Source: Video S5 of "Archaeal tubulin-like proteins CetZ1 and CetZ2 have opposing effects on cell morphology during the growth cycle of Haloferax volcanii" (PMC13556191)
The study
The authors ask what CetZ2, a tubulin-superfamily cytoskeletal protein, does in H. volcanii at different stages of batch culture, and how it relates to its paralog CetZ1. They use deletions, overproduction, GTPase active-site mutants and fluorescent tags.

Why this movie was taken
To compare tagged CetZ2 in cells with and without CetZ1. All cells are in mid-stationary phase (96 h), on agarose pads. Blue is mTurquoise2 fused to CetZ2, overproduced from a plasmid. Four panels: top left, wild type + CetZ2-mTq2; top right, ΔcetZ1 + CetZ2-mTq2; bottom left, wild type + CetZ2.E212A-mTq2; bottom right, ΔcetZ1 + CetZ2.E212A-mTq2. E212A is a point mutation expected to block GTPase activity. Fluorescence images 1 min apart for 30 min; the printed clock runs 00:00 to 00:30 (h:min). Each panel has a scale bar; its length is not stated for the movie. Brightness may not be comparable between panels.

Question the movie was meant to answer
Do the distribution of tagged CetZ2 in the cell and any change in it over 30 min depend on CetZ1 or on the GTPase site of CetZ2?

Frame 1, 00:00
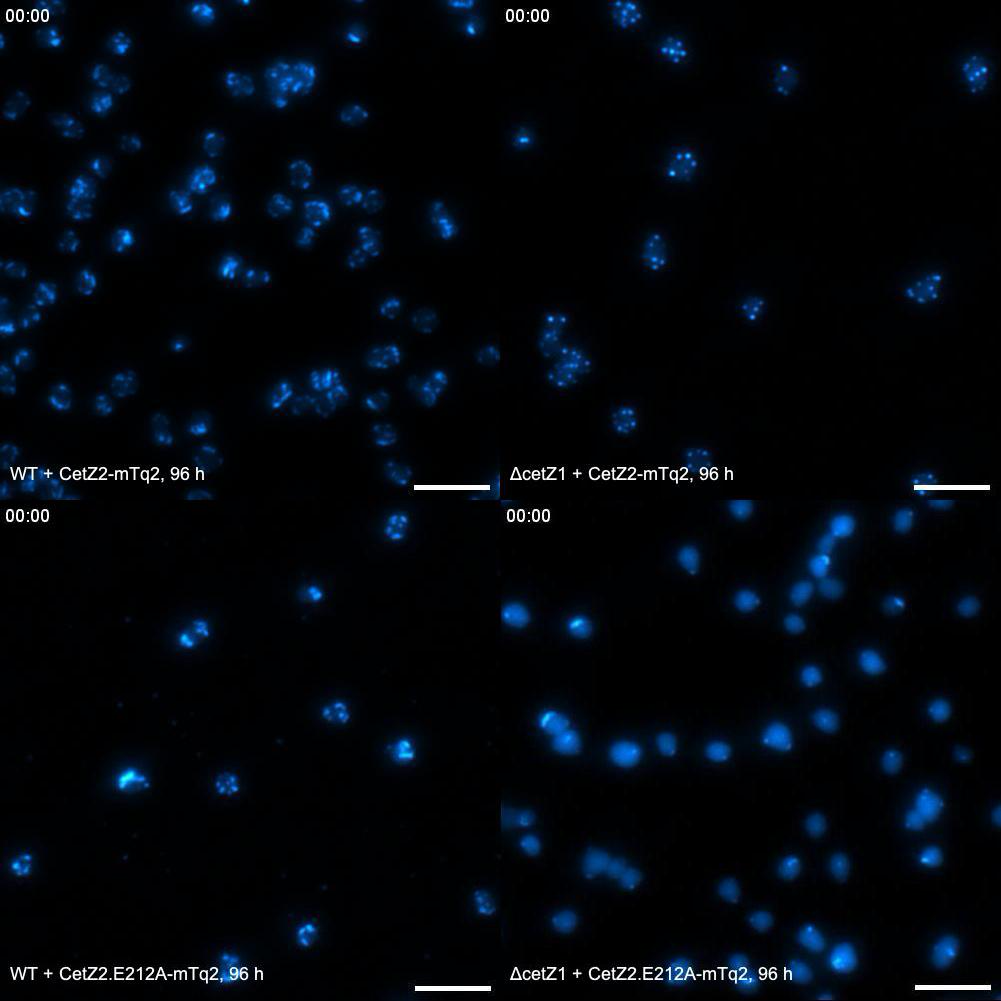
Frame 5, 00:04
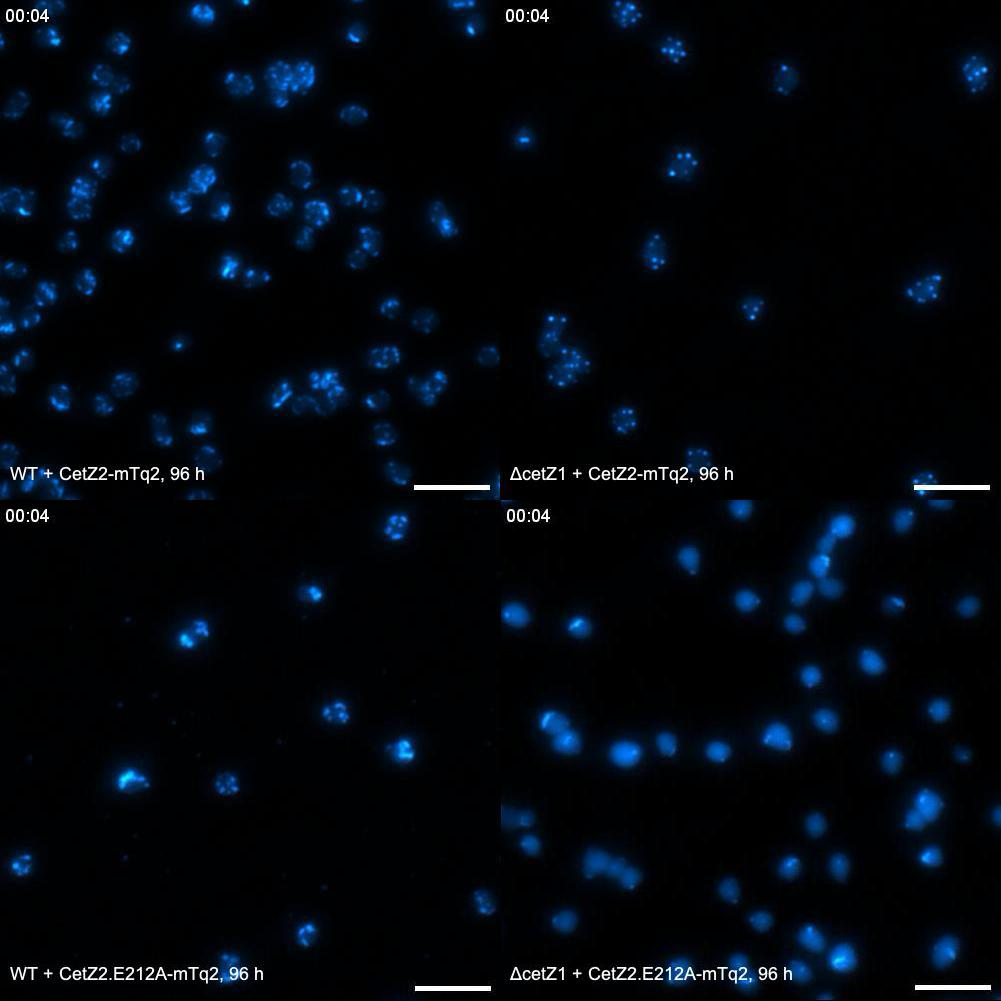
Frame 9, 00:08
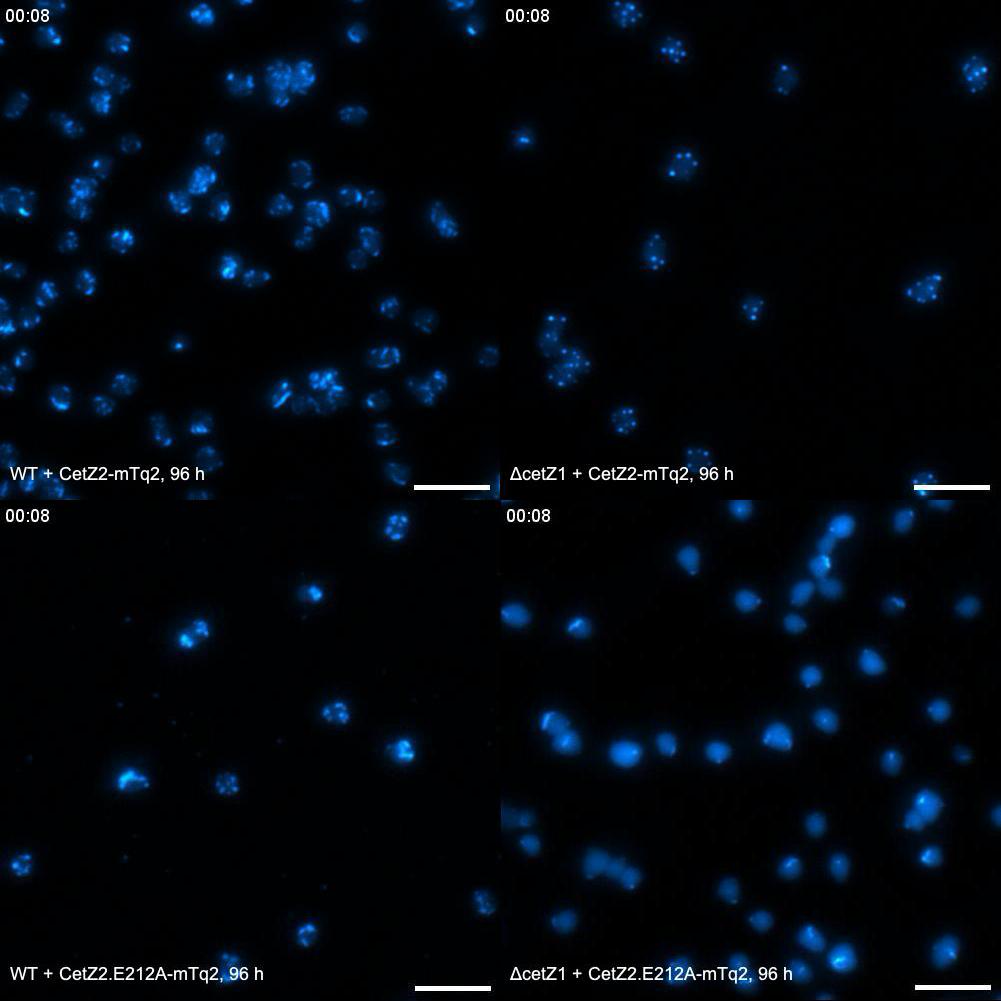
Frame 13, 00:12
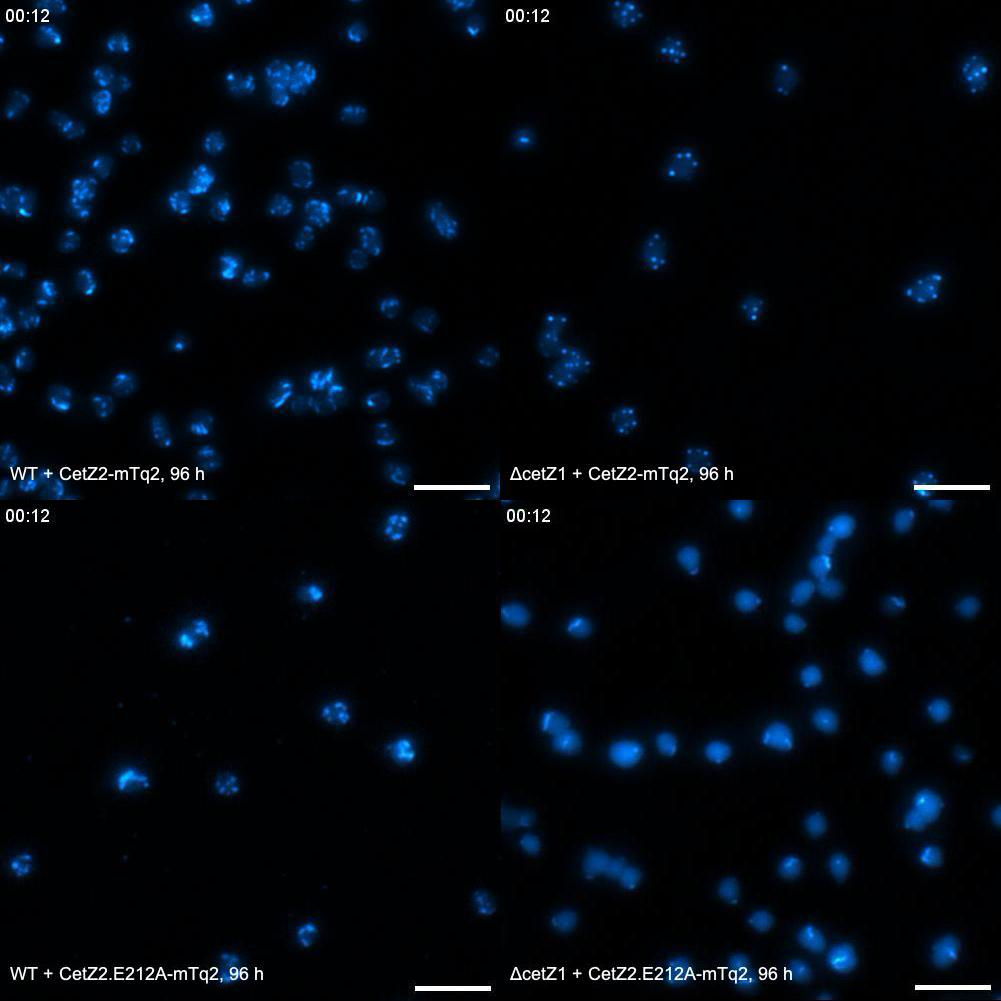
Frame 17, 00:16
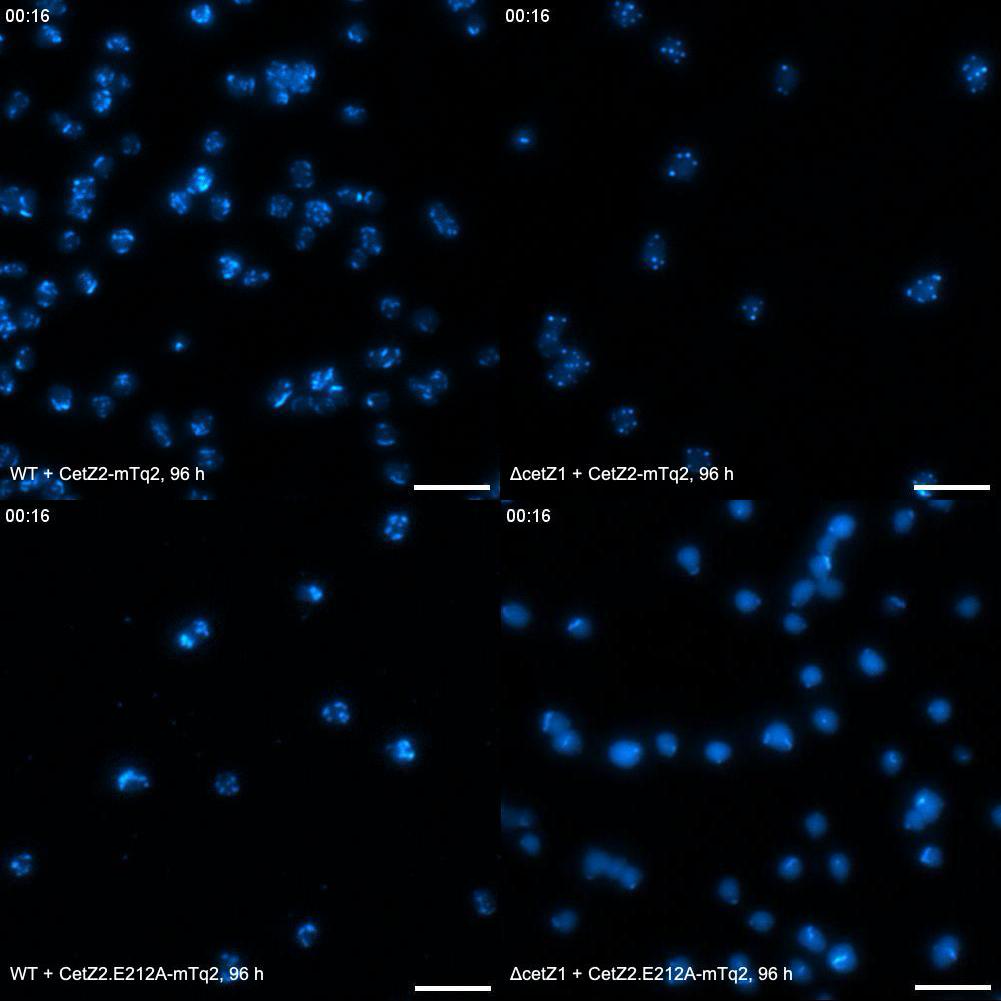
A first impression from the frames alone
Losing CetZ1 and the GTPase site together disperses CetZ2, although either change alone leaves it clustered. CetZ2 forms discrete puncta without CetZ1, and E212A forms foci and patches when CetZ1 is present, but E212A without CetZ1 fills most cells with haze for the whole half hour. If E212A only stabilized polymers, as blocked hydrolysis in tubulin/FtsZ proteins often does, it should assemble at least as well alone. Inference: the mutation may also weaken nucleation, a subunit contact or envelope attachment, and CetZ1 may supply the missing step. Alternatively, tag cleavage or a different expression level produces the haze.

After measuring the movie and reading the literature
Mutant CetZ2 needs CetZ1 to cluster
In one field of old archaeal cells, a CetZ2 protein with a damaged GTPase site is spread as haze in most cells that lack its sister protein CetZ1, which the authors already report; whether the mutation itself weakens clustering, or the amount or intactness of the protein differs, is untested.

What is untested comes first: no blot of tagged CetZ2 in ΔcetZ1 cells was found, so amount and cleavage of the fusion are uncontrolled, and no biochemistry tests the proposed mechanism.

The observation is real in this field. At 96 h, E212A-mTq2 without CetZ1 fills most cells with haze. At 00:00, 24 of 29 isolated cells hold under 10% of their signal in compact spots, against 0 of 51 cells in the other three panels and 1 of 11 in an independent WT+E212A movie; at 00:30 it is 23 of 30, 0 of 54 and 3 of 12. The ranking survives gamma and offset changes. Dispersal is partial: 18 of 29 cells keep some focus and 9 of 29 a clear one. Two other unevenness measures do not separate the double from Video S6 (p about 0.09). Remaining structures are nearly static (10-min correlation 0.94 versus 0.48 for WT+CetZ2).

The paper reports this. It states fewer foci and more diffuse fluorescence for E212A without CetZ1, cites this video and Fig. 5, and concludes that CetZ1 is needed for the large structures. 

The finding adds that E212A itself may weaken nucleation, contact or attachment. The evidence cannot settle this. In Fig. S8A, unmutated CetZ2 in ΔcetZ1 cells also looks largely hazy at 24 h (by eye), so the mutation is not always needed for dispersal; the rule that both changes are required holds at 96 h. The mutant may fail to gain the CetZ1-independent foci that unmutated CetZ2 shows later, which is inference.

Fig. S6B plots lower cell intensity for E212A in ΔcetZ1. I first took this as evidence against overproduction. Methods state that fluorescence was measured after an 8-pixel rolling-ball subtraction, which removes haze. Emulated on this movie, it keeps 0.22 of the double's signal and 0.44 of WT+E212A's, a ratio like the plotted drop. The level could be higher, equal or lower. Native CetZ2 appears unaffected by cetZ1 deletion (Fig. S1B), but the plasmid fusion was not shown. Fig. S3E shows mostly intact E212A-mTq2, only in wild type at 120 h and with anti-CetZ2.

Nearest opened work beyond the source is plant FtsZ1, whose T7-loop mutant shows no assembly alone in vitro; unmutated FtsZ1 does not either.

Commitment: CetZ1 matters for E212A clustering, 80%; an intrinsic E212A defect, 35%; the stage-linked version, 18%. Deciding tests: anti-mTq2 and anti-CetZ2 blots in all four strains, unsubtracted intensities, level matching, and induction of CetZ1 in hazy cells. Limits: one field per strain; main Fig. 5 unavailable.

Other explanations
1) Different fusion level (higher or lower), about 30%, may coexist with CetZ1 dependence. Fig. S6B plots LOWER cell intensity for E212A in ΔcetZ1 (peak near 0.05 versus 0.10-0.15 x10^4). I first read this as ruling out overproduction; that was wrong. Methods say all fluorescence analysis used rolling-ball subtraction of 8 pixels, smaller than a cell. A similar 8-px opening on the displayed movie keeps 0.22 of the double's signal versus 0.44 (WT+E212A) and 0.36 (ΔcetZ1+CetZ2). The lower plotted intensity could be mostly removed haze, so level is open both ways. It is an emulation on display data (76 px = 5 µm bar), assuming native pixels. Within the double panel, spot share does not follow brightness at 00:00 (rho -0.15, p=0.43) but falls with it at 00:30 (rho -0.49, p=0.006), which does not favour 'too little protein'. Native CetZ2 is similar in WT and ΔcetZ1 on Fig. S1B, but that is not the plasmid fusion.
2) Tag cleavage 10%: Fig. S3E shows mainly full-length E212A-mTq2, in WT, 120 h, anti-CetZ2, blind to free mTq2; ΔcetZ1 untested.
3) Delayed culture stage 7%: 24 h cells look alike; Methods say growth rates of deletion and overexpression strains were indistinguishable, against.
4) Focus or display 4%: sharp streaks in the same field, and a check.

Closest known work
PMC13556191 (source, opened): same movie, strains, observation and main conclusion. Left as new: only the untested proposal that E212A itself weakens nucleation, contact or attachment. PMC8142252 (opened, passages): Arabidopsis FtsZ1 and its T7-loop mutant D275A (about 15% activity) show no evident assembly alone in vitro. Same: paralog pair, GTPase mutant that does not self-assemble. Differs: unmutated FtsZ1 also fails alone; purified plant proteins. Search results only, not opened: PMC8187382, PMC11621097, PMC10606840, PMC12583498.

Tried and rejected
Whole-cell CV dominated by cell edges, weak separation (0.47 versus 0.56-0.60). Inner CV and p10/p98 separate the double from the S5 panels but not from S6. Lax focus test, 30 of 32, replaced by graded thresholds. Brightness between panels rejected: contrast adjusted. Fig. S6B as evidence against overproduction: withdrawn after Methods and the emulation. Trend from haze to foci over 30 min: none (0.059 to 0.053, 10 of 32 up). Streak growth: 6 up, 4 down of 32. 'Dependence runs one way': withdrawn; the text reports CetZ1.E218A filaments somewhat less frequent without CetZ2. 120 h CetZ2-mTq2 has cortical background plus a focus, spot share 0.17: not the same haze.

